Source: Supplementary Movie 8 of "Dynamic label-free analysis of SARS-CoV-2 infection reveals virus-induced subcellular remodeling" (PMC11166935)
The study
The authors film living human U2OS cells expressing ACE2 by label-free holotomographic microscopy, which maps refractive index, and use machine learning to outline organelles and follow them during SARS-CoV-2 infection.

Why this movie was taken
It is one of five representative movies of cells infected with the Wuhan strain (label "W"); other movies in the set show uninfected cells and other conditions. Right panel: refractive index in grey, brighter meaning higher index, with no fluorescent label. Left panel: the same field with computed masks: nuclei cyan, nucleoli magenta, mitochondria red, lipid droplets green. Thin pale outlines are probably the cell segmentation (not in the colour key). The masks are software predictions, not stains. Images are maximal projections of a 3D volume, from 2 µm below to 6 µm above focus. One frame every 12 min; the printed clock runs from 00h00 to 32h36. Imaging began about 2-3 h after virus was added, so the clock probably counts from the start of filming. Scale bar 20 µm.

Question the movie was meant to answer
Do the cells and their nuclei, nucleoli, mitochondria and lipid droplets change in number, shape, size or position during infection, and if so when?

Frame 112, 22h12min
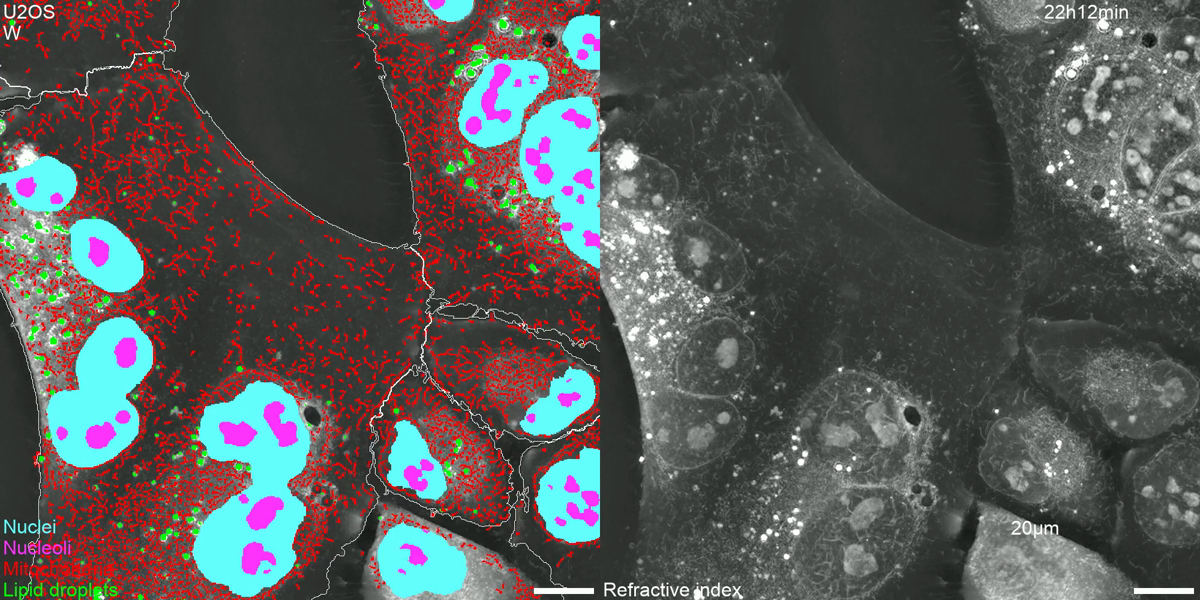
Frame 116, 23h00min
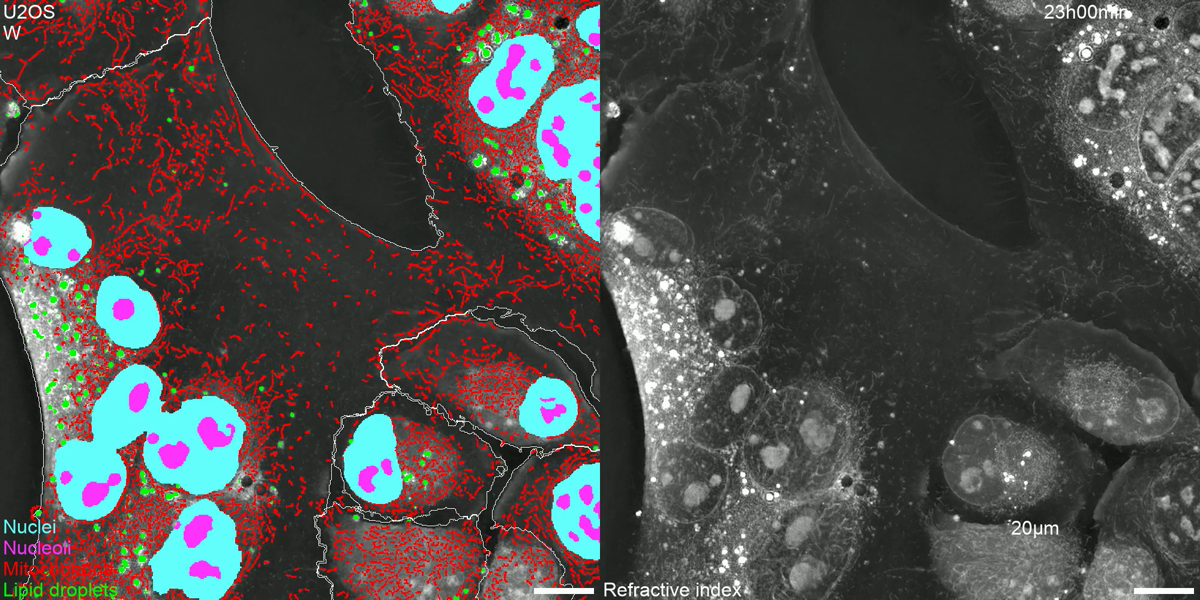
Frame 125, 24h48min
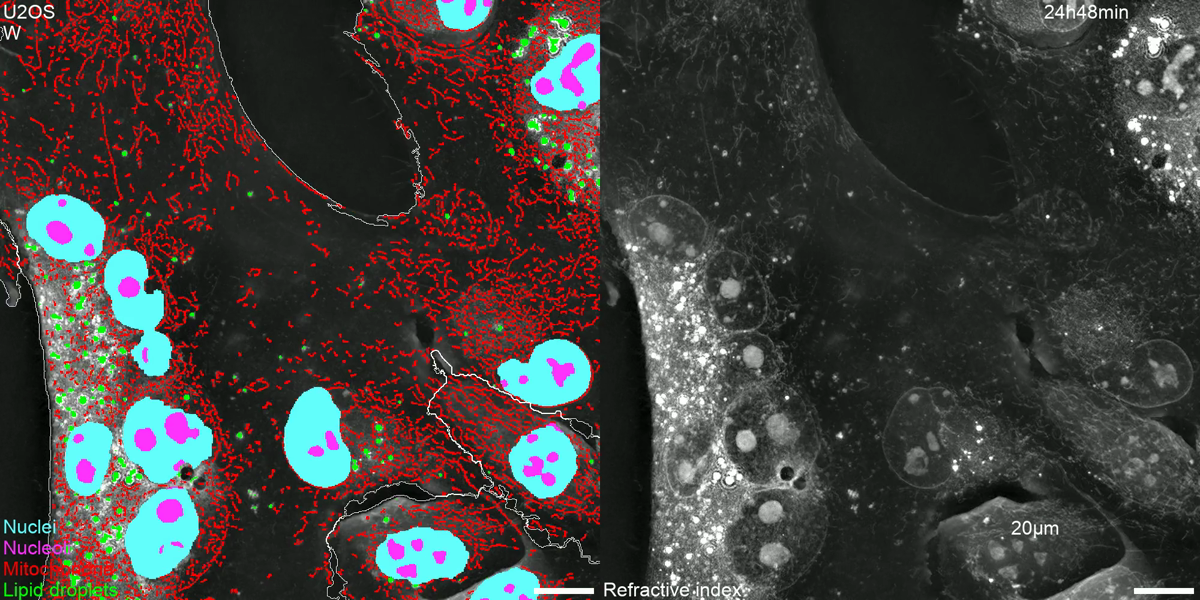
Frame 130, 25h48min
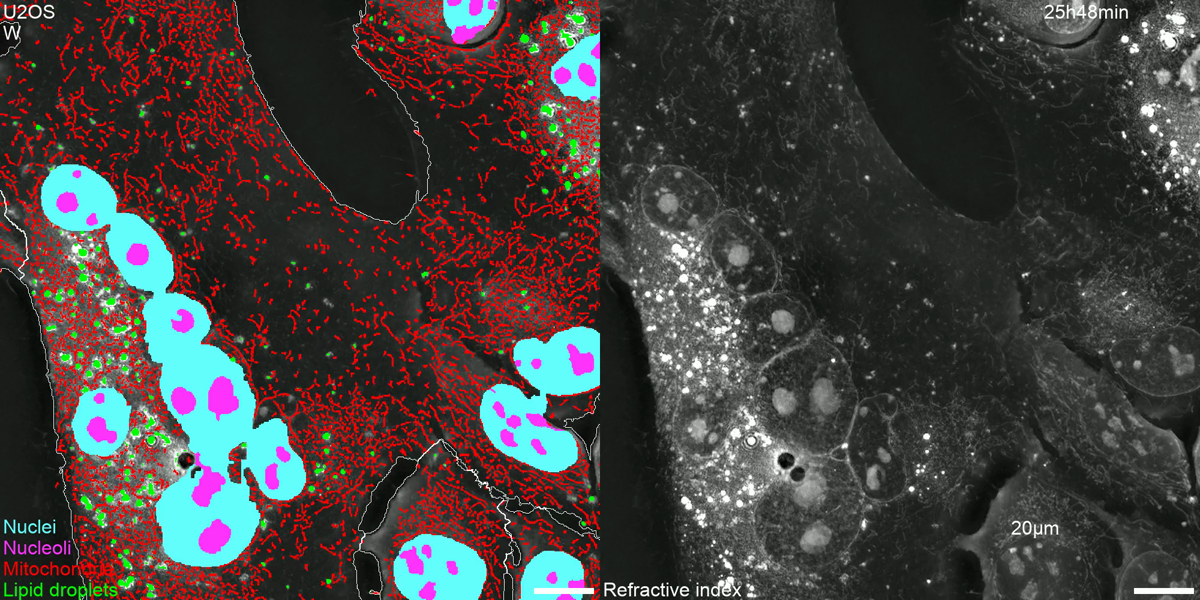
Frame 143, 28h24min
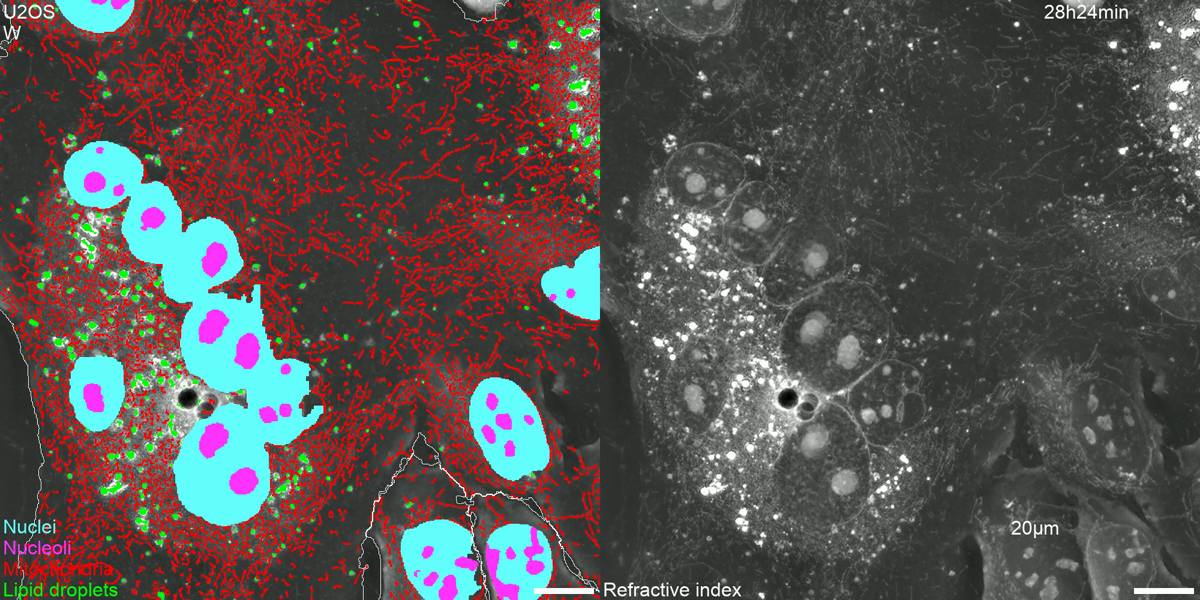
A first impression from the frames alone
The hub crosses between two nuclei that had been pressed together since filming began. Frames: at 24h12 the bright strand-rich cytoplasm and its small vacuoles lie on the outer side of the binucleate pair. At 24h48-25h00 a vacuole sits in the gap between the two nuclei. By 25h48-26h00 vacuoles and bright cytoplasm lie on the opposite, droplet-packed side, and another nucleus has arrived from the outer side. The pair had touched for about 24 h. Inference: a centrosome hub re-centres in the enlarged cytoplasm and wedges the pair apart, so the hub may seek the cell centre while nuclei are arranged around it. Alternatives: the nuclei rotate around a fixed hub, or these are different vacuoles.

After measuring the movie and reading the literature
Cell hub slips between two touching nuclei
In one infected cell with two touching nuclei, filmed after it joined a larger fused cell, two small vacuoles and the bright material around them passed through the gap between those nuclei in about two hours and ended at the centre of the new nuclear cluster.

This is one event in one cell (1 of 1 that could be examined; 0 of 5 other movies, where no comparable pair was found). Three decisive tests cannot be run on this file: a centrosome label, microtubule or dynein inhibition, and the z-stack.

When cells fuse, each brings its own perinuclear organising region. The first reader proposed that in one infected cell this region moved from the outer to the inner side of two nuclei in contact for a day. The position change is confirmed.

The nuclei share a bright seam from frame 1. Two vacuoles sit in the outer notch while the pair joins the left-hand nuclei. From frame 122 they travel inward: their mean distance from the line through the nucleolar centres falls from +16.9 µm to zero at frames 127-128 and reaches -10.6 µm by frame 140. They cross in order, keeping their spacing. Bright strand-rich cytoplasm goes with them; the seam fades ahead while contact survives on the outer side. The leading vacuole is nearly black in projection through the crossing, which argues against passage over or under the nuclei. The second is often no darker than the nuclei, and may overlap one.

Several measurements limit the interpretation. The large vacuole of frame 1 shrank hours earlier, so vacuoles are a temporary marker. In frames 122-125 the vacuoles move 21.5 px inward while the nuclei barely shift; in frames 125-130 they are almost still while the nuclei slide about 39 px outward, without independent drift correction. Nuclear separation rises from 33 to 41 µm, but hand-placed centres already gave 38.5-40.0 µm at frames 112-114. Turning of the nuclei is small and uneven during the crossing and mostly follows it. "Wedged apart" is therefore not supported.

The best explanation is passage of a juxtanuclear centre through the gap, with nuclei then shifting round it. That it is a centrosome, or seeks the cell centre, is inference. Passive flow and nuclei sliding past a fixed hub remain possible.

Movie 20 shows a pair joining a syncytium with no visible crossing. Movie 11 shows nuclei round a bright centre, the general end state.

The source paper reports nuclear clustering and altered tubulin; Fig. 1B shows the start and end of what appears to be this field. Figs 2 and 4-6 were not opened. The nearest paper opened describes centrosomes lying between osteoclast nuclei. What is left as new is one live side-change through a nuclear contact. I rate it a new case of a known kind.

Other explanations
1. Nuclei move past a stationary hub (about 25% as the whole cause). For: frames 125-130, vacuoles about 1 px, nuclei about 39 px. Against: frames 122-125, vacuoles 21.5 px, nuclei about 2. It fits the second half of the event; uncorrected stage drift limits both halves.

2. Vacuoles are passive cargo in cytoplasm flowing through the gap after fusion, without any centrosome (about 25%, overlaps with rival 1 and with the best explanation). For: vacuoles turn over and are not an organelle marker. Against: the vacuoles travel with bright strand-rich cytoplasm and similar vacuoles sat amid bright radial strands early on. Not excluded.

3. Vacuoles pass over or under the nuclei (about 10%). Against: V1 near black and the seam opens. For: V2 often no darker than the nuclei; V1 not dark at 122-123. Projection covers -2 to +6 µm only.

4. Different vacuoles vanish and form on either side (about 4%). Against: spacing and order kept frame to frame. Weakest at 122-123, where brightness changes.

5. Stage drift or mask artefact for the crossing itself (under 2%). Against: measured relative to nucleoli in the same frame, without masks.

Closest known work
Nearest opened: PMC12863296 (passages). Osteoclasts contain single and clustered centrosomes, which can lie between nuclei or freely in the cytoplasm, plus microtubule centres on the nuclear envelope. Same: centrosomes lodged between nuclei of a fused cell. Differs: fixed staining in the passages read, no virus, no passage through a nuclear contact.

PMC11166935 (passages and figures opened): same field; nuclear clustering and altered tubulin, not the path of the hub.

Abstracts only: PMC2788420, centrosome proteins bind nuclei after fusion with myoblasts; PMC5552355, dynein-dependent centrosome centration in worm zygotes; PMC10507024, spike-induced syncytium formation.

From memory, unverified: older paramyxovirus syncytia work on nuclei gathering along microtubules round centrosome-rich centres.

Left as new: one live example of an unlabelled hub changing sides through a day-old contact between two nuclei.

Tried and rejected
First drift check gave near-zero shifts, probably from fixed printed text; not used. A second crop gave mixed shifts; no usable drift correction resulted. Vacuole detection by threshold failed before frame 127. First seeded tracks swapped vacuoles at 121-123 and lost the nucleoli before about 117; vacuoles were re-seeded by hand for 112-124 and only frames 117 on are relied on. Watershed nuclear areas were unreliable. Dropped ideas: the frame-1 vacuole is the one that crosses; the pair is fully separated; the nuclei clearly turn like rollers during the crossing (mostly after it).

